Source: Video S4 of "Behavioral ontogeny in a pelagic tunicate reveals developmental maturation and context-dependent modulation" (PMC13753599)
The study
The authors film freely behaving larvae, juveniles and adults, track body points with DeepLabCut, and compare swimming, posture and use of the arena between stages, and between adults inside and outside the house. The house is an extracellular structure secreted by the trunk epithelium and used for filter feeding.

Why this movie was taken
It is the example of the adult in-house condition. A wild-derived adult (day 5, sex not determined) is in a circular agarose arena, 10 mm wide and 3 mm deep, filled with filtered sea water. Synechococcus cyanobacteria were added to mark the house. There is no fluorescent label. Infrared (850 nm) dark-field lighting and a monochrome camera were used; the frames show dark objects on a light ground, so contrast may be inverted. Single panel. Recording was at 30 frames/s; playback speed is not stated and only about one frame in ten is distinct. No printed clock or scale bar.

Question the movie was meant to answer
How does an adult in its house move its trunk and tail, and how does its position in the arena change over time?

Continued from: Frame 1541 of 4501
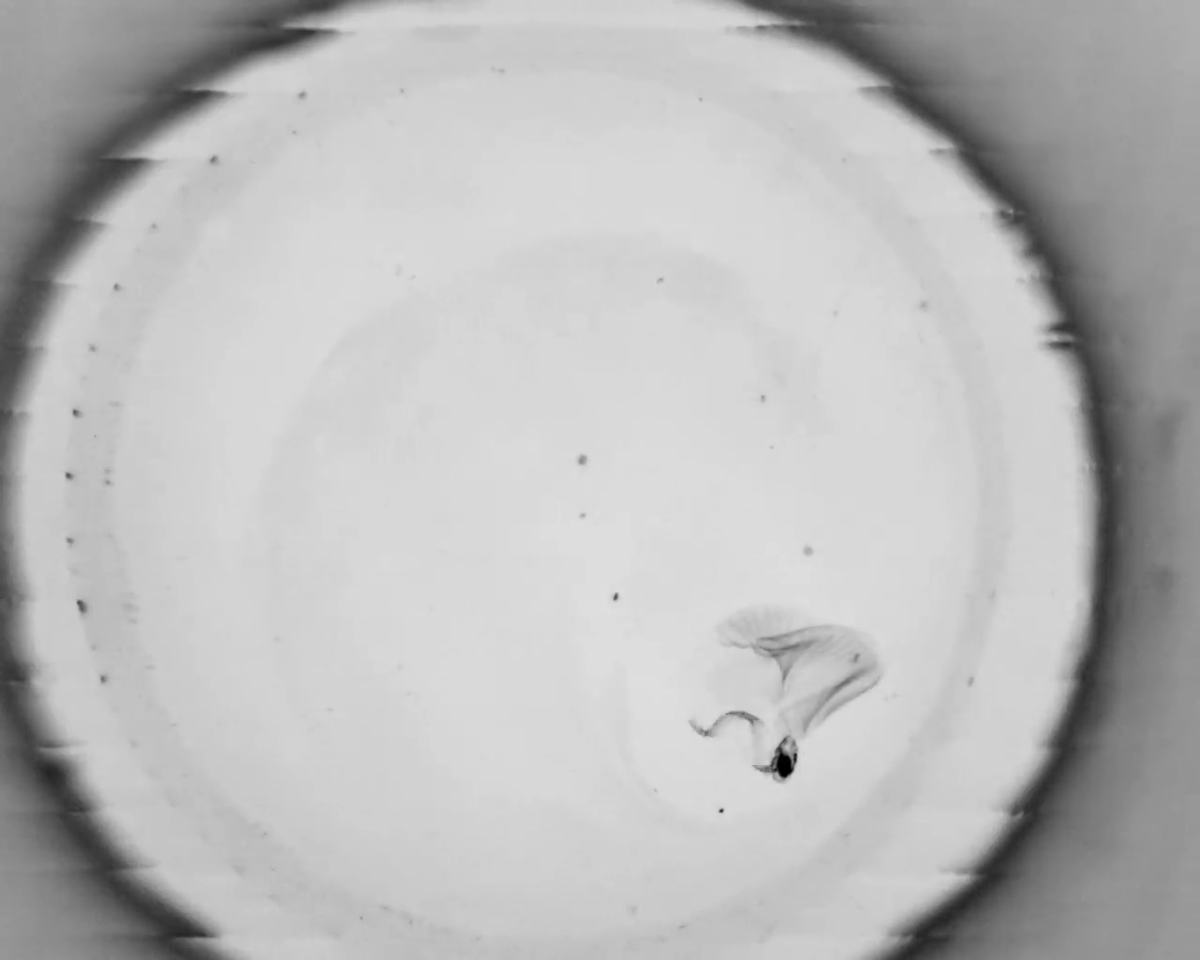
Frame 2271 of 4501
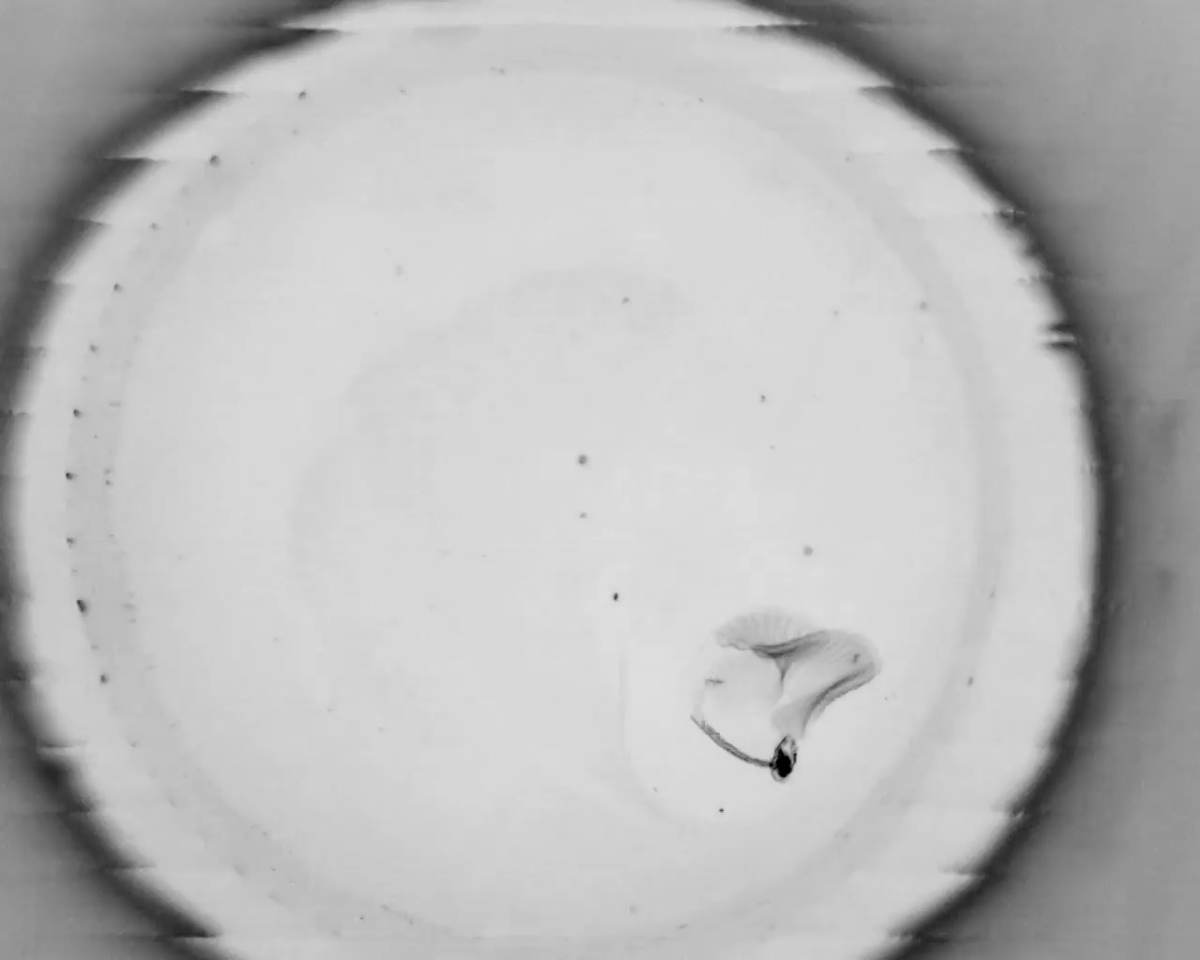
The food-concentrating filter has partly slackened again as the tail pump pauses. The lobes look narrower, their paired dark bands have drawn together, and the outer margin has pulled inward, while the tail lies in one smooth, sharply outlined curve along the edge of its chamber. Earlier stops gave the same pairing, so loss of pressure explains this better than uneven loading. In earlier work, the house depressurizes and water runs backward when the tail lets go of its chamber, and the filter's elastic fibres shorten; restarting stretches them and shakes particles loose toward the mouth (PMC10688231). The pause may therefore be part of feeding, though backflow and particle movement are not resolved here. Complete stops were few in this interval, but shorter, partial narrowings came between them at uneven intervals.

The lobes and ribbed fan remain loaded with *Synechococcus* but have darkened little since the last note. Supply and removal have probably come closer to balance, or fewer cells now arrive. The cyanobacterial arc in the surrounding water is fainter and shorter, which fits filtering, although mixing or settling would look similar. The expelled pellet beyond the tail has not moved, and the trunk and house have not travelled.

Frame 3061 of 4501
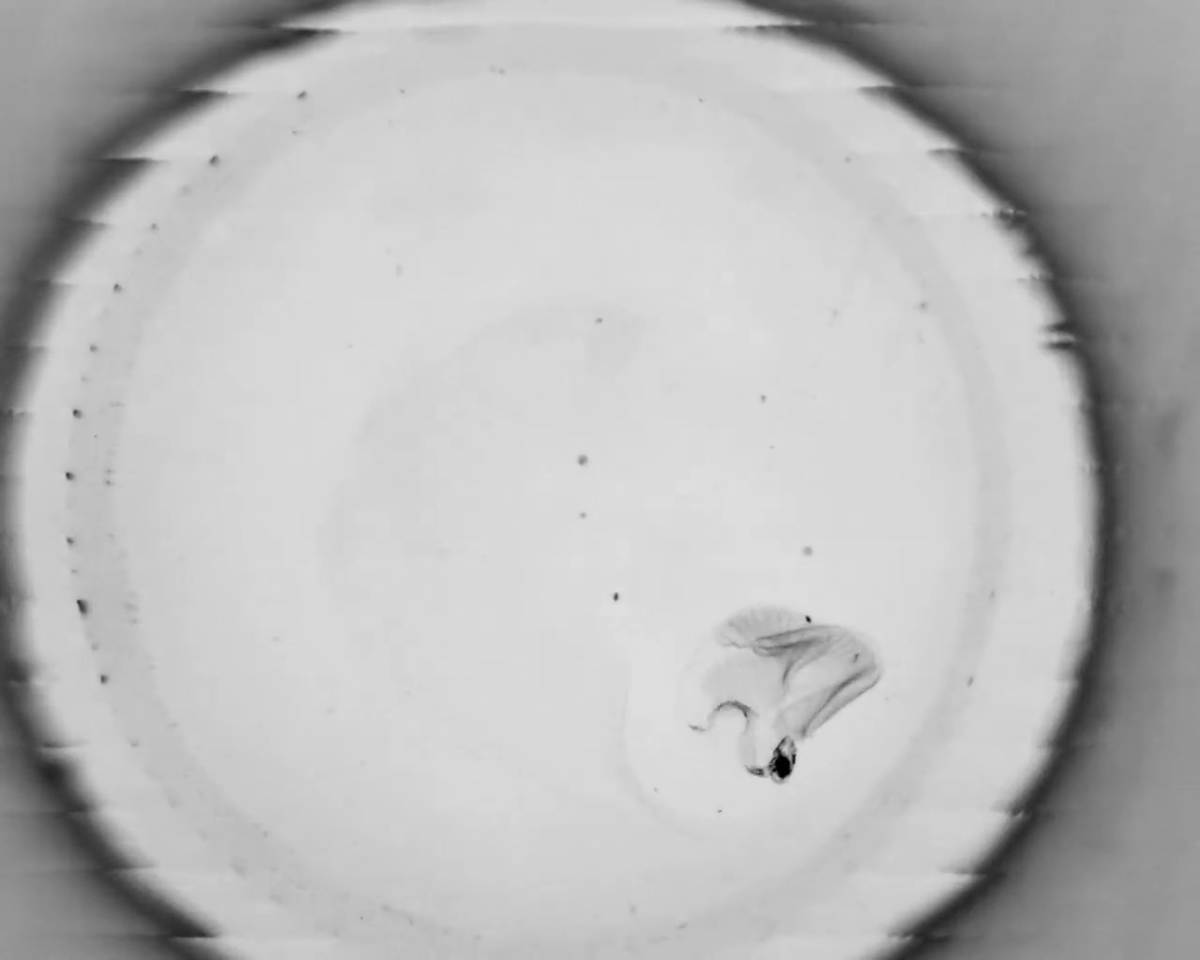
The tail pump has switched to a regular rhythm of stops, and the gut has expelled a second pellet. From about frame 2505 the tail came to rest in one smooth curve roughly every 40 frames, far more often than before. Each stop was followed by the same order: S-bends resumed with the filter still slack, and only afterwards did the bands separate and the lobes broaden, as they remain now. Pressure from the tail probably holds the mesh open, and its elastic recoil probably expels water when pumping stops. Repeated pauses may be loosening trapped cells, as described in other work (PMC10688231), or may reflect rising filter resistance.

A dark knob stood out from the gut toward the mouth end of the trunk from about frame 2841 to 2993, then vanished just as a compact particle appeared in the house with the tail at rest. This is almost certainly a pellet leaving the rectum. The stops were absent for most of the time the knob was visible, which may be coincidence. Renewed flow carried the pellet into the ribbed fan, and it now sits at the fan's margin rather than having left the house.

The rounded patch between tail and filter has darkened steadily, as a loading mesh would. Trunk position and heading are nearly unchanged, so renewed pumping produces no visible travel.

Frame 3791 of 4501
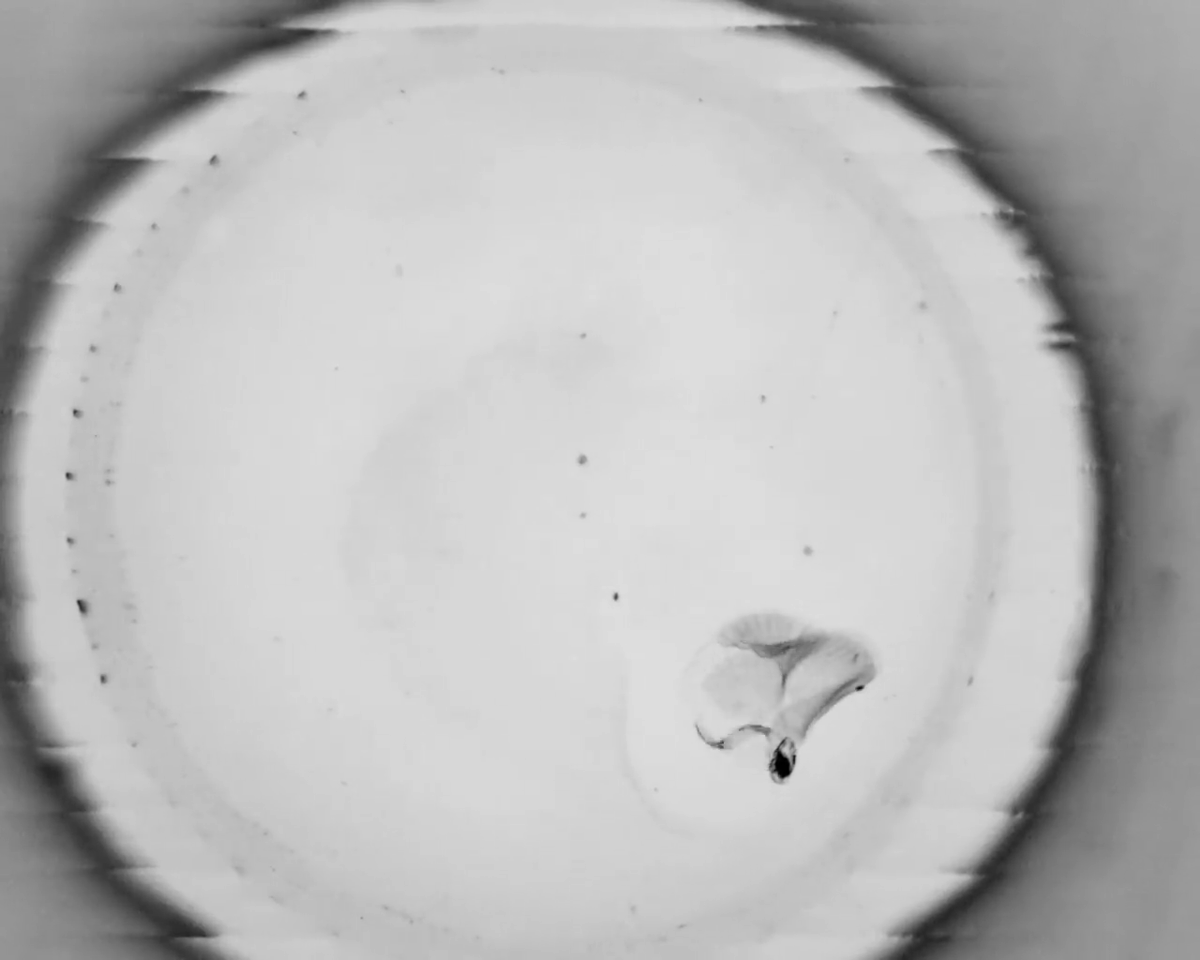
The tail pump keeps cycling between short bouts and lulls, and the food-concentrating filter follows with a delay. Stops came every 30 to 55 frames through almost the whole interval, with one longer run of beating, about 95 frames, shortly before this point. The filter was slack for about half of each cycle. Just now the bands drew together as the tail lay in one smooth curve along its chamber edge; S-bends have resumed but the mesh is still slack, the same order as before, so probably several strokes are needed to rebuild pressure. What sets these pauses is unknown; clogging of the filters or neural control of feeding could do so.

The rounded patch between tail and filter persists through both filling and slackening and continues to darken slowly. It is probably a mesh gathering *Synechococcus*, perhaps an inlet filter, rather than freely suspended cells. The second pellet crept from the ribbed fan along the outer margin of a lobe, rounded its tip, and now sits at its outer edge, so it is still held in or against the house.

The trunk has still not travelled. With each stop, though, the trunk and the specks fixed to the house draw slightly together, about 2% of trunk length for the trunk, as if the whole house shrinks when pressure falls.

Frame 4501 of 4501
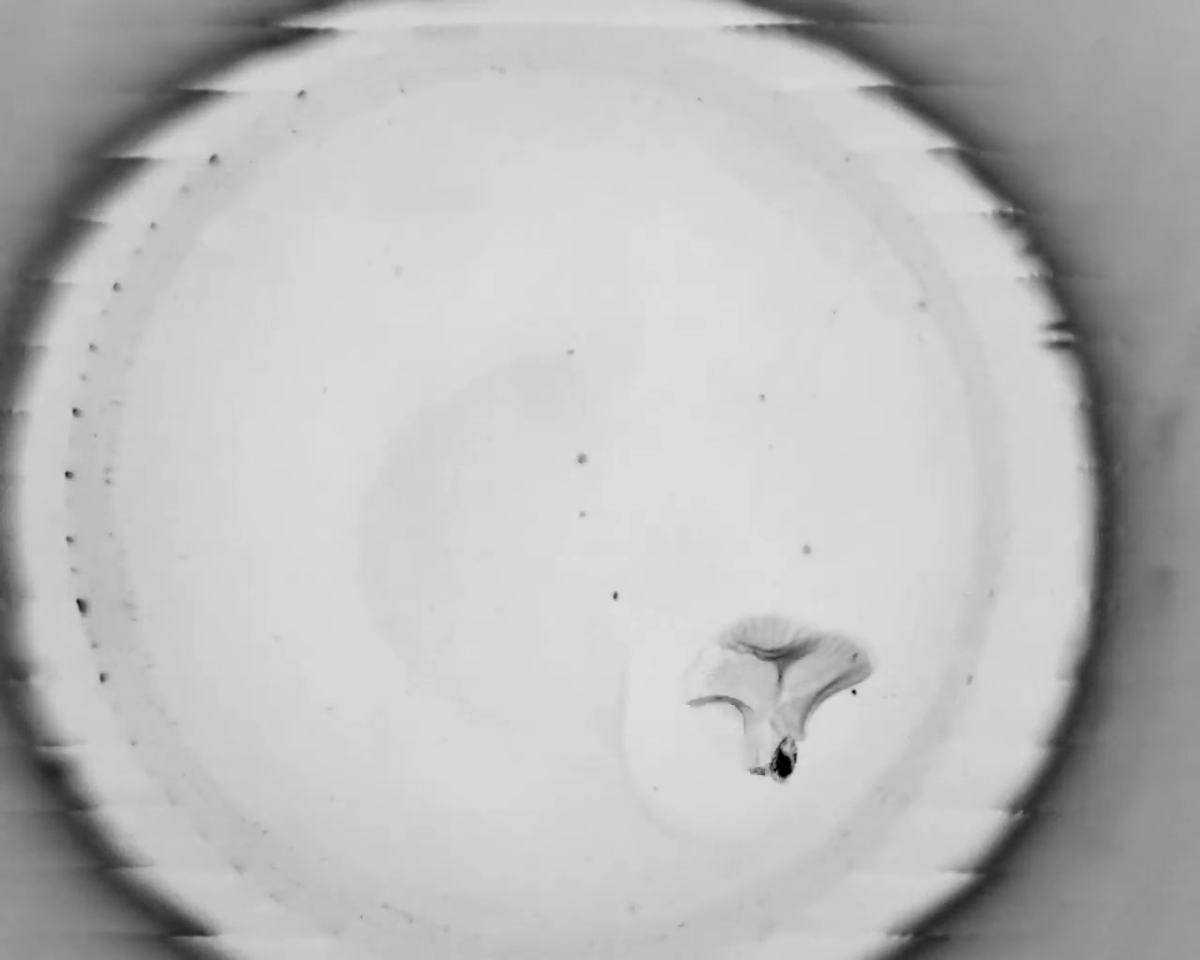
The tail pump has stopped and restarted many more times, mostly every 30 to 50 frames, and the food-concentrating filter again follows its pressure. Late in the interval the rhythm loosened: two stops in quick succession kept the mesh slack for longer, then a run of S-bends held the lobes broad. The tail then lay in one smooth curve along the chamber edge as the bands drew together, and S-bends have now resumed while the mesh is still slack. Each collapse came within one or two sampled intervals of a full state, so the filter probably depends on nearly continuous beating to stay open, though playback speed gives no duration.

The patch between tail and filter dents and shrinks as the tail arches into it, then rounds out in the lull. It is therefore a flexible house surface lying against the tail chamber, or trapped material on one; other work shows that the chamber walls flex as the tail beats (PMC10688231). The second pellet lies clear of the lobe when the lobe narrows and against its edge when it fills, so it is probably held by the house rather than fixed to the mesh.

Over the whole movie, tail work has powered filtering, with the trunk nearly stationary in the arena after a small early drift.

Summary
The adult's tail is a muscular pump inside a house that it secretes. Alternating S-bends drive water through the house: from about frame 70 a clear plume, probably filtered water leaving by the exit port, grew into the suspension and stirred it. *Synechococcus* then made the food-concentrating filter visible from about frame 550. Its lobes darkened fast until about 1400 and slowly afterwards. A speck later seen within one lobe was already there in frame 1, so loading explains the appearance better than late expansion.

The filter partly collapsed whenever the tail lay in one smooth curve along its chamber, then refilled after S-bends resumed. From 713 to about 1800 most stops came 135–190 frames apart, with two close pairs. Irregular, often partial narrowings followed. From about 2505 stops came roughly every 40 frames, with longer gaps near 2900 and 3670. In other work, such arrests depressurize the house, and restarting shakes particles loose toward the mouth (PMC10688231).

The gut expelled two pellets, near frames 849 and 3001. The first left the house near 1241; the second stayed against it. Ingestion itself was not visible.

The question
The movie answers this partly. Tail movement is clear in form: opposite S-bends alternate with smooth resting curves. Tail beat rate and wave direction remain open, because compared postures are too far apart and playback speed is unknown.

The answer for position is clear for this animal. The trunk stayed between the arena's centre and wall with nearly constant heading. It moved about a fifth of its length toward the lobes by about frame 1000, while a speck in one lobe barely moved, so this was reshaping within the house more than travel. In the paper's recording of an adult outside its house, the animal ranged over most of the arena. One animal per condition cannot show what is typical, and this house might be touching the arena floor.

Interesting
1. Tail stops become about four times as frequent near frame 2505, when the filter has long been loaded. The change is clear, its cause is not: clogging, a neural feeding rhythm or a fuller gut could do it. If stops serve to clean the mesh, their rate should rise with *Synechococcus* concentration and fall in a new house. Record tail muscle activity in both.

2. A dark knob in the trunk marked the second pellet before release, and stops ceased for most of that time (2817–2961). The pellet left during a stop. One case cannot show a link between defecation and pumping, and the gap near 3670 had no visible pellet. Track gut and tail together over many pellets.

3. The whole house shrinks slightly at each stop: the trunk and a speck below it move toward the lobes while the lobe speck moves toward the trunk, and a fixed arena speck does not. Pressure loss throughout the house explains this better than a pull on the trunk alone. The shifts are only about 2–5% of trunk length, but repeat over some 50 stops.

4. A rounded patch between tail and filter appears by about 1541, darkens steadily to the end and dents as the tail arches into it. It is probably an inlet filter gathering cells: the abandoned house beside the free adult keeps a pair of rounded, ribbed surfaces, so the ribbed fan here could be its partner. Confidence is moderate to low. Fluorescent beads and a side view would settle it and measure flow.

